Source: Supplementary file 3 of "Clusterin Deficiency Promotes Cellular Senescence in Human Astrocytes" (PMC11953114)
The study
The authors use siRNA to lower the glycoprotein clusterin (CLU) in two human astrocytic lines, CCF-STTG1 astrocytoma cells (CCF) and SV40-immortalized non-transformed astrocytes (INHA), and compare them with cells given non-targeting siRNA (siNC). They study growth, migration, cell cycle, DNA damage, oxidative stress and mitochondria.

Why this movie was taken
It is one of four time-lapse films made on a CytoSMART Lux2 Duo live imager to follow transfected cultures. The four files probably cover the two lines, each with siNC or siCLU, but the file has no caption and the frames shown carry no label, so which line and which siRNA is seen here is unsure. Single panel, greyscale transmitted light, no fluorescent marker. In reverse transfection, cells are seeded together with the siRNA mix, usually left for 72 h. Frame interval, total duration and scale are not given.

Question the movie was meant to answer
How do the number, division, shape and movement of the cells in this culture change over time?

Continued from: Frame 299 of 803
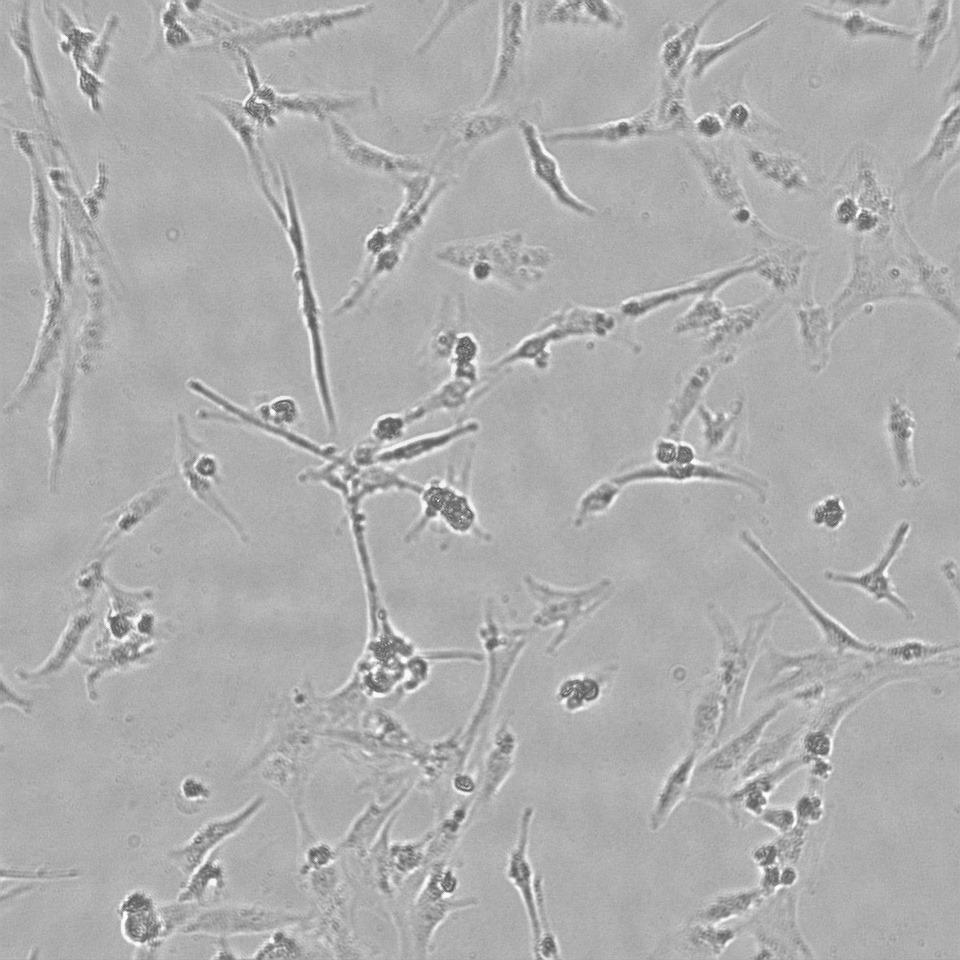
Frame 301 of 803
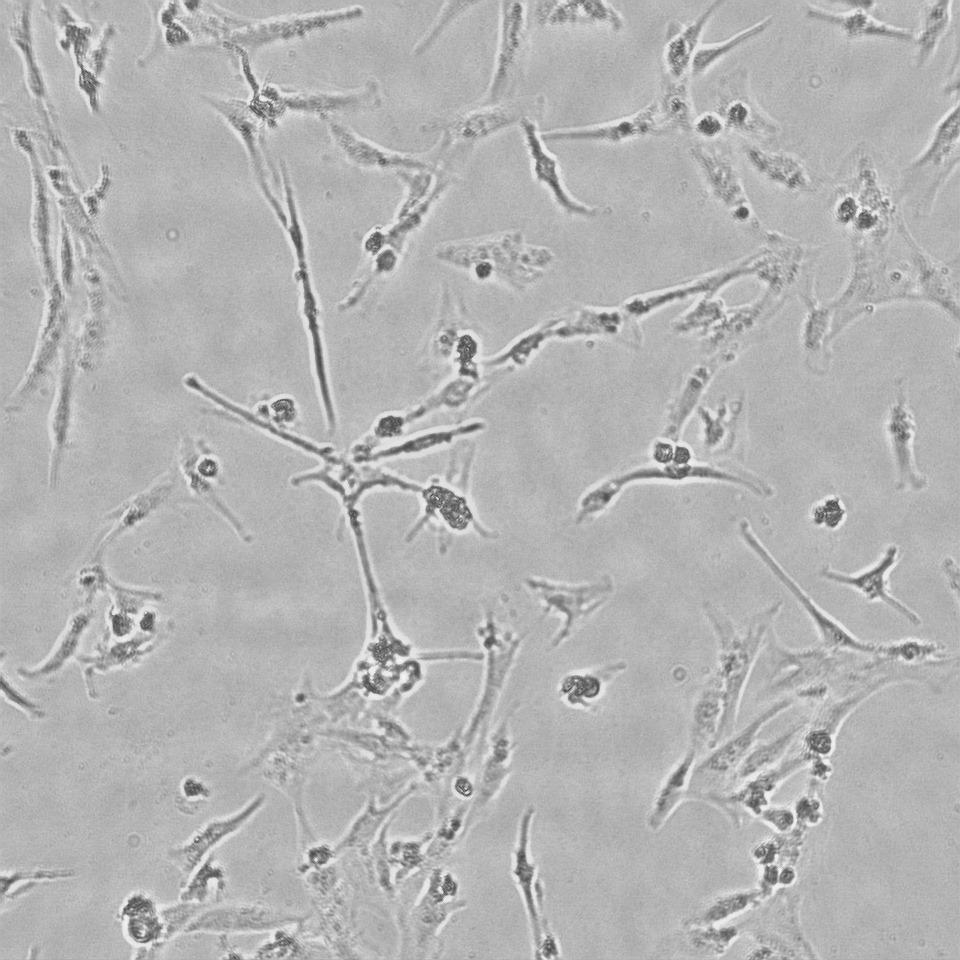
The culture is still rearranging its contacts one cell at a time. The former hairpin cell straightens and draws its side bulge into a tapered spindle by frame 300. Its leading end swings off the strand toward the central group and onto the dark-capped cell beside it, so the reconnection I suggested is being re-routed rather than simply made firm. Contraction along the cell's axis with new adhesion at the tip would explain both changes.

The star-shaped cell and its elongated partner now show no visible bridge, consistent with likely daughters completing their separation as each crawls on its own adhesions.

The free three-armed cell shortens its upper arm again while its body broadens, and a cell left of the hub pulls in most of its upper process. A dark, lobed body in the open space shows a clearer thin process, so a living cell is probably underneath it or partly rounded. The central cords hold, and I see no new division.

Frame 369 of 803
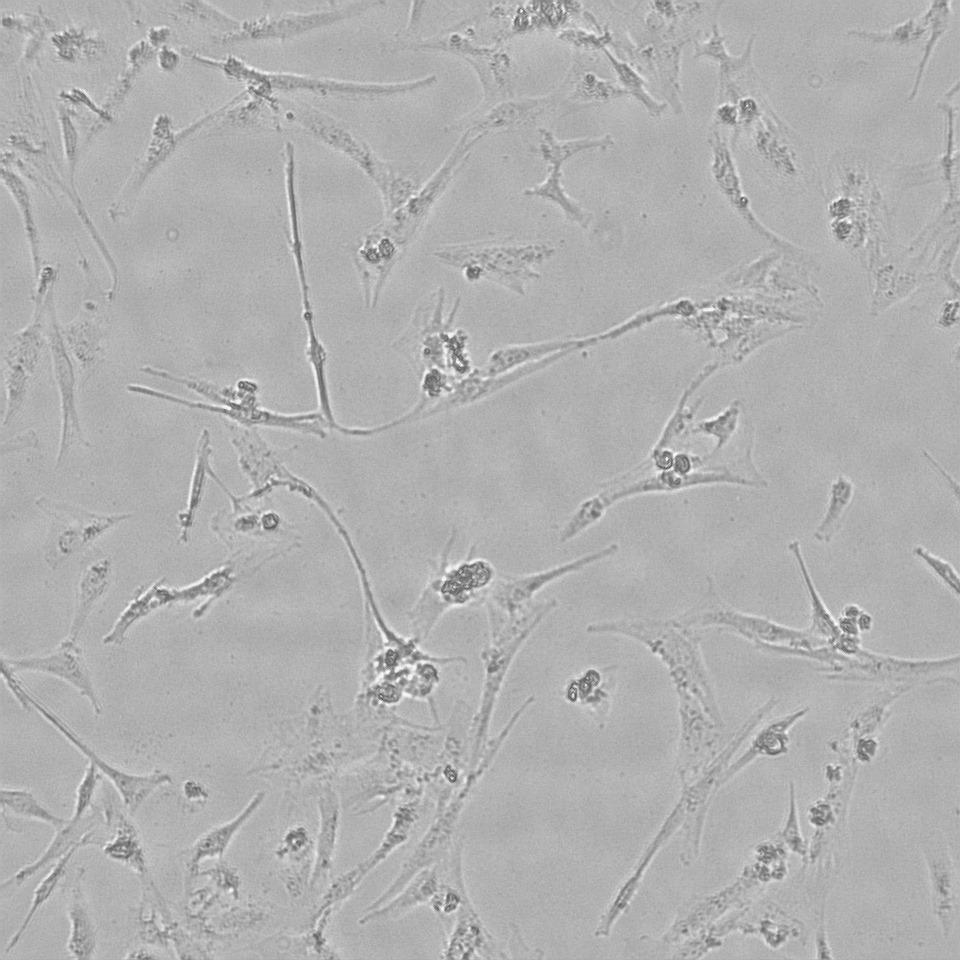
The culture is still cycling, and one cell now gives the clearest division of this stretch. The isolated spindle in the upper middle draws in its ends by frame 319, stays spherical from 324 to 335, is two touching bodies by 339 and by 347 has spread into two mirror-like, branched halves joined by a narrow neck, which lengthen their arms through 369. That fits mitotic rounding, cleavage and integrin-based re-spreading before abscission.

Living cells are also moving the dark bodies. The large granular clump leaves the hub intact on a bipolar cell that extends, shortens and crawls away, strongly favouring carried debris over a dying cell. The free three-armed cell meets a lobed body by frame 324 and draws it toward the strand below, by adhesion or perhaps engulfment; this film cannot tell which.

The hub itself comes apart: the lower cord's head swings aside and its cord bows, suggesting less tension. A step in focus at frame 313 makes all cells look paler, so apparent flattening there is not evidence of spreading. The remaining arm reaches toward the right-hand chain and rejoins it by 358. Left of the hub, two cells pull apart without visible rounding, so separation is likelier than division.

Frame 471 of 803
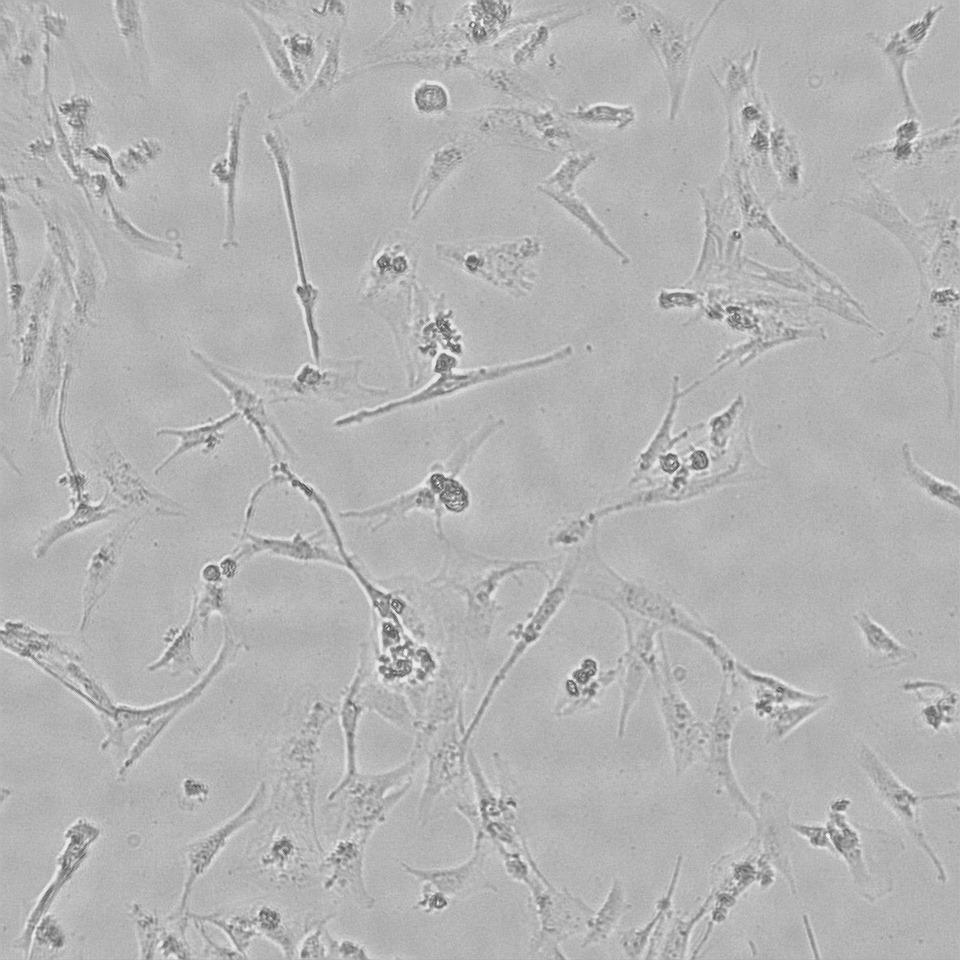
The long cord now fails section by section, and its cells return to independent crawling while division continues. Its junction with the tall spindle parts by frame 405, leaving a forked end, and its attachment to the right-hand chain by 437. The middle cell is left as a free, straight spindle and the chain's severed end draws in to a blunt stump, consistent with adhesion release and actomyosin recoil. The tall spindle barely moves, so its own anchorage probably holds.

Right of the hub, below the future arch, a flat, elongated cell at frame 411 rounds up by 415, is two stacked bodies by 419, and re-spreads from 425 to 437 as two cells joined by a thin bridge. This is a clear division, and the daughters rebuild adhesions at once. A smooth sphere appears near the top by 469 as a spread cell rounds, probably entering mitosis.

Meanwhile, an arched chain forms toward the right from frame 420. A spindle carrying a dark body also crawls onto the surviving lower cord and joins it by 454, showing recruitment by contact. The large granular clump travels on with its bipolar cell, further supporting carriage.

The mirror-like daughters polarise apart, one lengthening into a spindle, but still touch at one corner at 471, so their final separation is unproven.

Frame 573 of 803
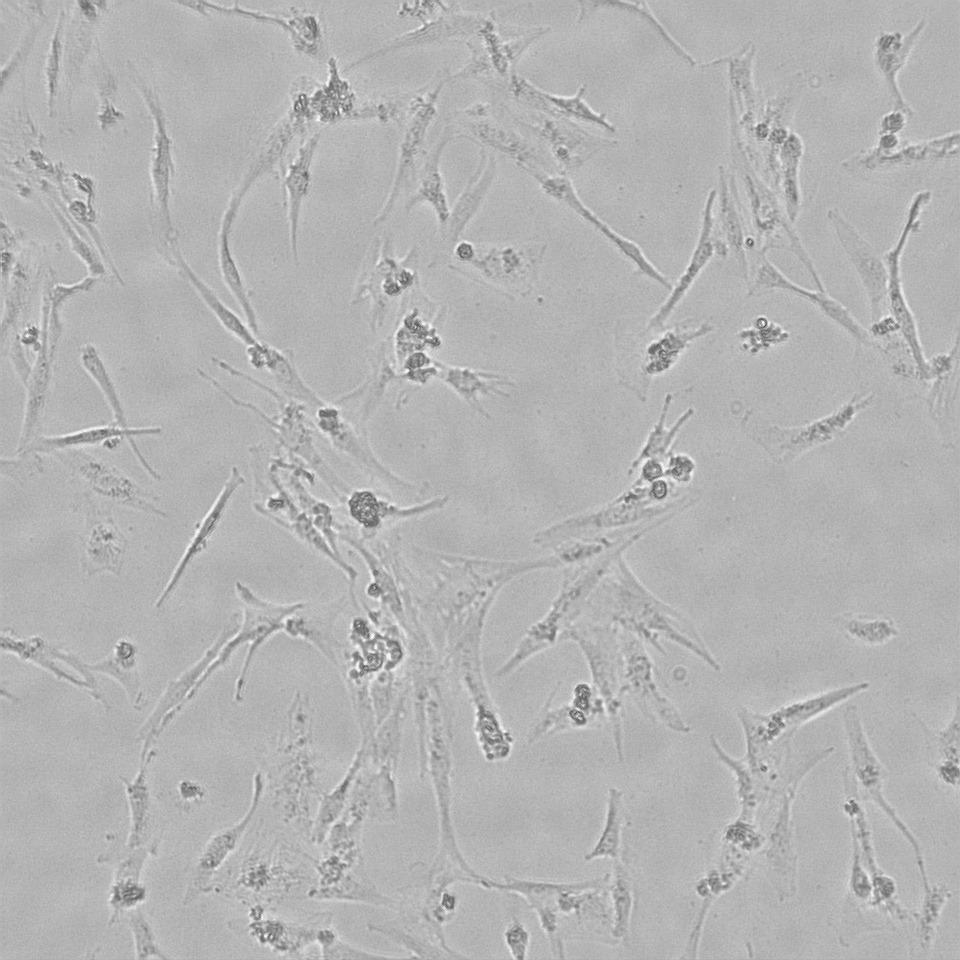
The cells are trading long, taut cords for a broader, aligned sheet at the hub while division continues. The sphere near the top divides cleanly: still one body at frame 475, it is two equal bodies by 477. One daughter begins to spread by 483, the other stays round until about 491, and by 513 to 521 they are separate, branched cells. No debris obscures it, so rounding, cleavage and re-adhesion are all visible.

The free spindle left by the broken cord also divides. It draws in to a sphere on thin threads by 539, is two rounded bodies beside its dark body by 545, and by 573 the two have spread apart, one by the dark body and one as a short-armed cell. The threads fit retraction fibres that keep its place.

Below the hub, cells flatten side by side, with concave edges suggesting shared contractile tension. A long cell with a dark tip retracts steadily from 522 to 573, probably a tail release. The right-hand arch breaks by 522, yet new elongated cells link the upper group to the hub. The carrier of the large granular clump folds into the hub by 539, then sends out a new process. The tall spindle's anchorage has now failed, for it has shortened sharply by 539.

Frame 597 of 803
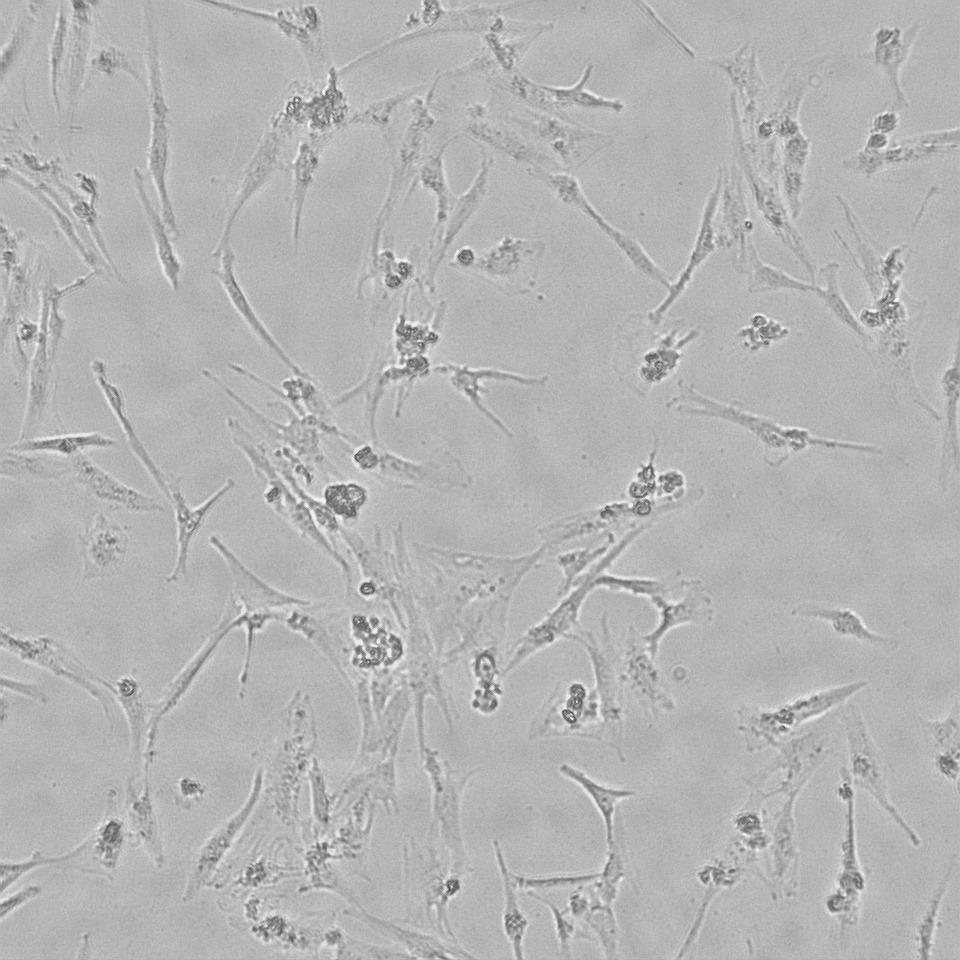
The culture gives another clean division, just right of the hub. A flat, triangular cell still spread at frame 577 is a sphere by 579, stays one body to 583, and is two equal touching bodies by 585 and two re-extending cells by 589 to 597. No dark debris obscures it. Rapid rounding, cleavage and polarised re-spreading fit mitosis followed by fresh adhesion and actin-driven protrusion, so cells here can complete division.

Death accompanies it. Farther right, a tall, taut cell bows by 581, then between 581 and 585 breaks down into a dark, blebbed, granular mass that has not re-spread by 597, leaving only a thin process. Simple loss of adhesion should leave a smooth, shortened cell, so apoptosis is likelier.

Links are being exchanged around them. The long upper-left spindle releases its lower end by 577 and draws back, while its neighbour extends down to the same hub margin. The cord below the hub parts, and the dark-tipped cell keeps retracting. The straight spindle left of the hub becomes three-armed without rounding, and an elongating neighbour reaches it, probably shape change through new contacts rather than division.

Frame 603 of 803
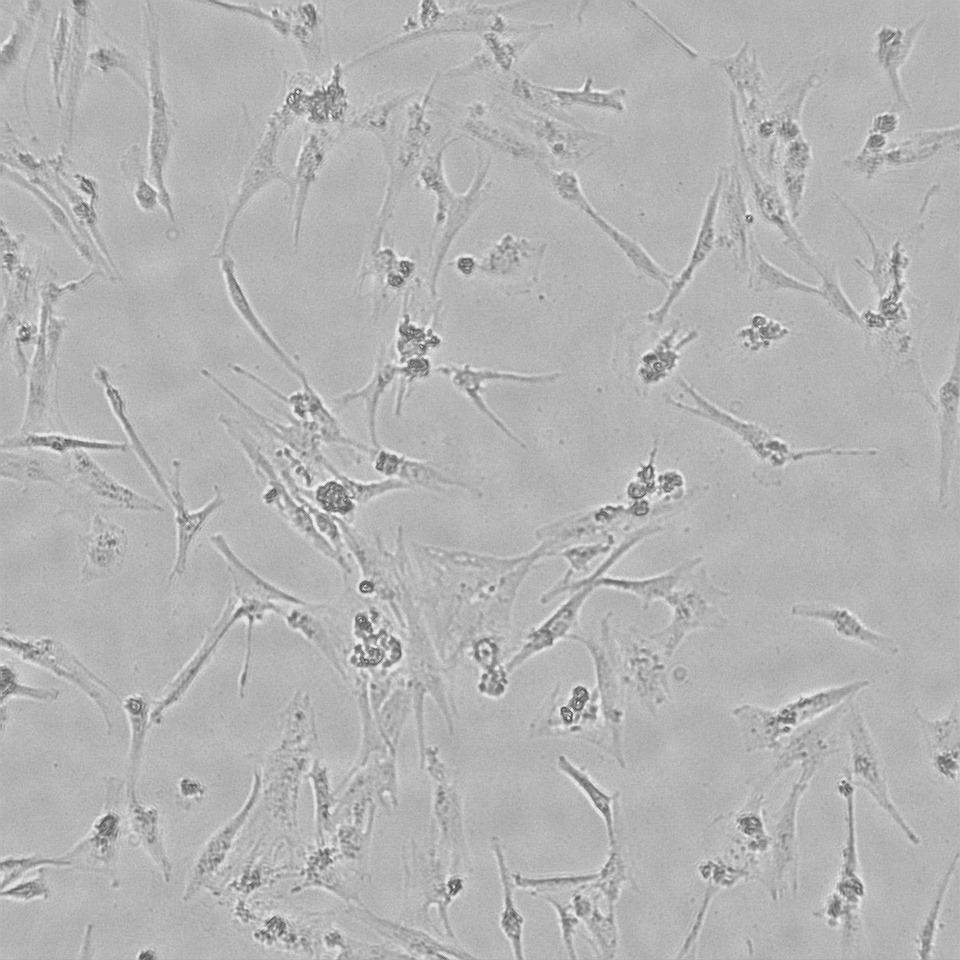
The culture is mostly releasing and re-anchoring individual cell ends, with no clear new division. Left of the hub, the slanting spindle drops the lower end that ran along the strand below it; by frame 599 that end is a blunt knob, which then rests beside the neighbour carrying a round dark body. Such a quick retraction, followed by little further movement, fits adhesion failure and actomyosin recoil until the remaining anchors hold. In the upper left, the shorter spindle pulls in its lower end and finishes as a bulb behind a pale, broad front beside the tall spindle, probably protrusion at one end and rear release at the other.

At the upper-left hub margin, the compact, dark lobed body gains a process by 599 that lengthens rightward by 603, so a living cell is probably carrying it or lies beneath it. The probable daughters right of the hub flatten and overlap, supporting continued re-spreading after division, though complete separation is unproven.

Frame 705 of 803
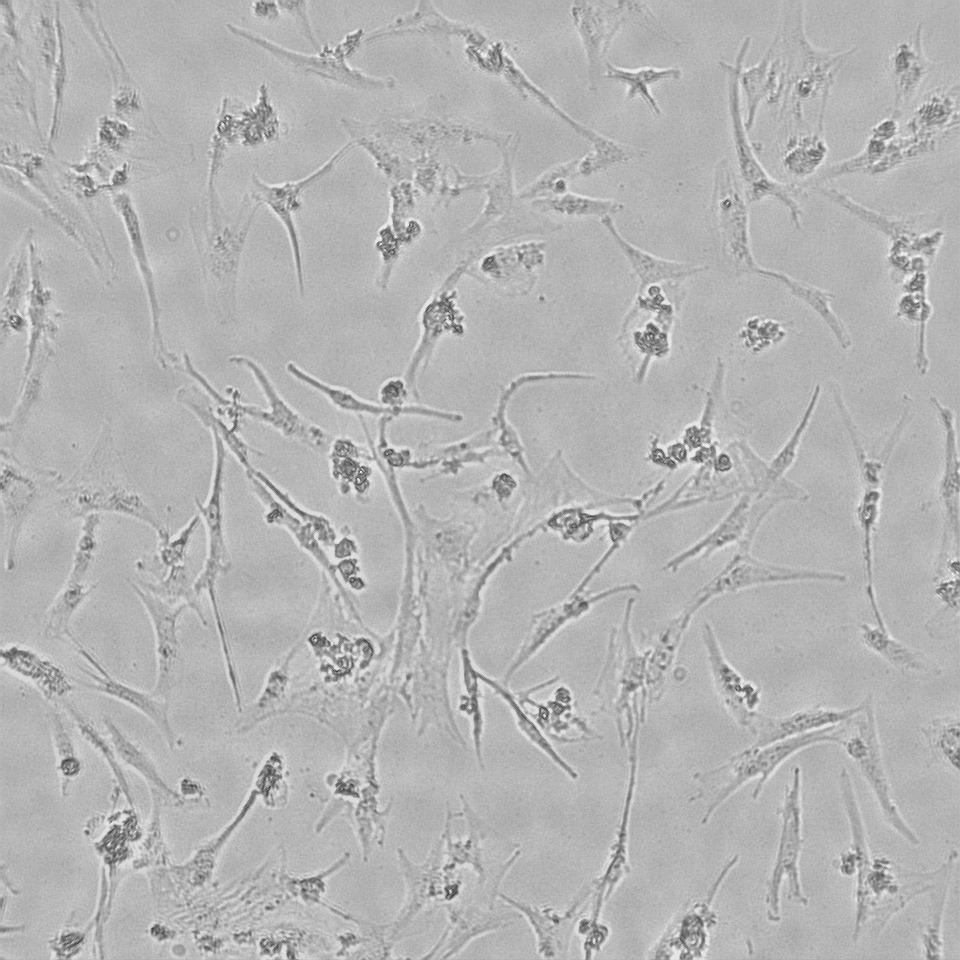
The culture is drifting back from a sheet to taut cords, so the broadening at the hub was temporary there. The flat cells on the hub's right pull into a dense diagonal strand by frame 654 and a thin arched cord by 705, while a new long cord forms below by 688 to 705. Contact guidance and actomyosin tension probably drive this.

Left of the hub, a spindle drops its hold on the dark-capped cell by frame 620 and flattens into a star-shaped cell. It stays bridged to its neighbour at 654 and is separate by 671, as that neighbour straightens and stretches.

A granular clump enters from the left edge and travels steadily down a cell chain, probably carried. Cells also die in place. Near the lower left, a broad flat cell still spread at 633 is a compact granular clump by 637 and stays one through 705, with no sign of an arriving carrier. At the far right, a spread cell rounds by 641, turns ragged by 659 and is a dark, granular body by 663, probably a second death.

Rounding alone proves neither division nor death. In the upper left, a body rounded between long arms from about 633 to 693 flattens into one three-armed cell, and a dark-capped cell by the hub rounds at 633 and re-spreads by 649 still single. I see no convincing division.

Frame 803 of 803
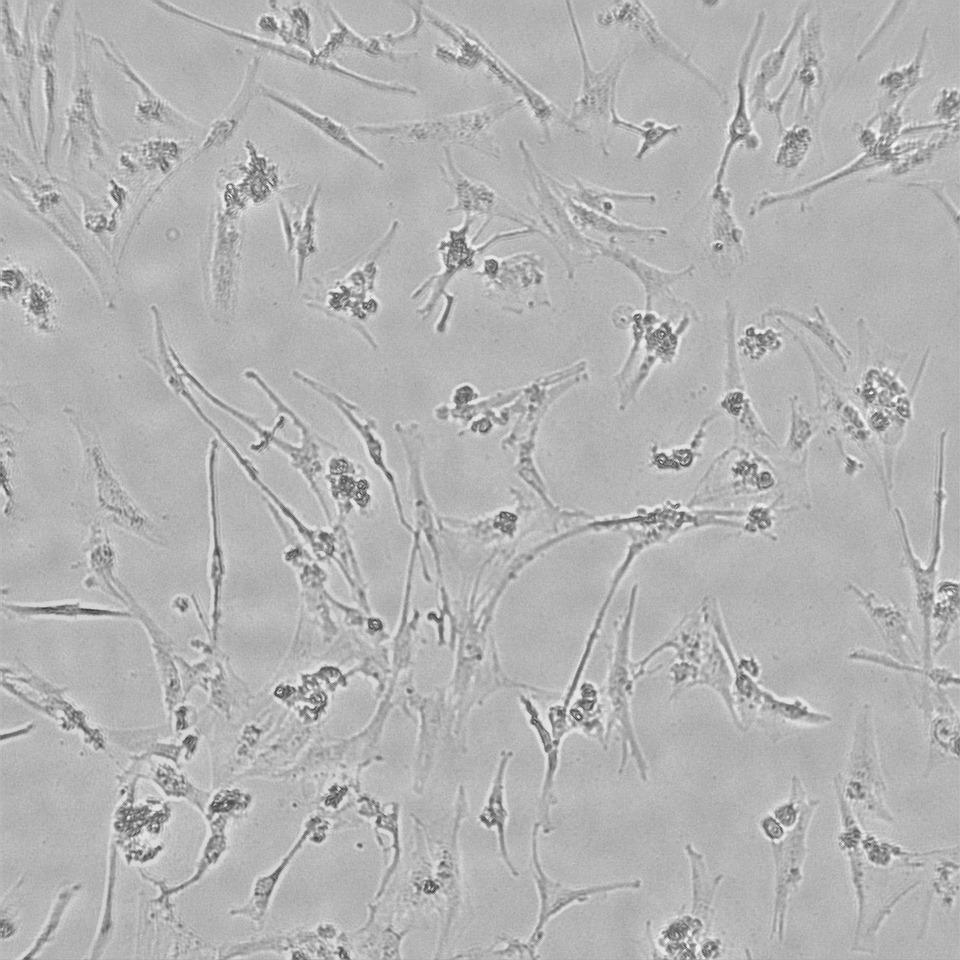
The culture ends still remodelling cell by cell, neither confluent nor settled. The granular-clump carrier above the hub touches the dark-capped spindle by frame 713, stretches its process into a thin tether that holds until about 769, then loses the contact by 771 and draws in to a stub, as expected when adhesion yields to actomyosin pull. The capped spindle meanwhile withdraws its long tail into a knob by 721 and keeps its dark cap throughout. A neighbour whose thin process crosses the knob slides away without the cap by 787, so the cargo does not visibly change cells.

Right of the hub, a cord straightens and gains a branch to the cells below by 803, probably because new anchors share its load. The long cord below is brief, its end drawing in by 721, so tension is only local.

Division continues to the last frame. Near the lower right, a flat, branched cell still spread at 793 draws in by 795, is a sphere at 797 to 799 and two equal touching bodies at 801 to 803, a clear mitosis. Divisions have nevertheless not filled the field, so net growth is modest at most and some cells are probably lost as fast as others divide. This culture alone cannot show whether clusterin loss is the reason.

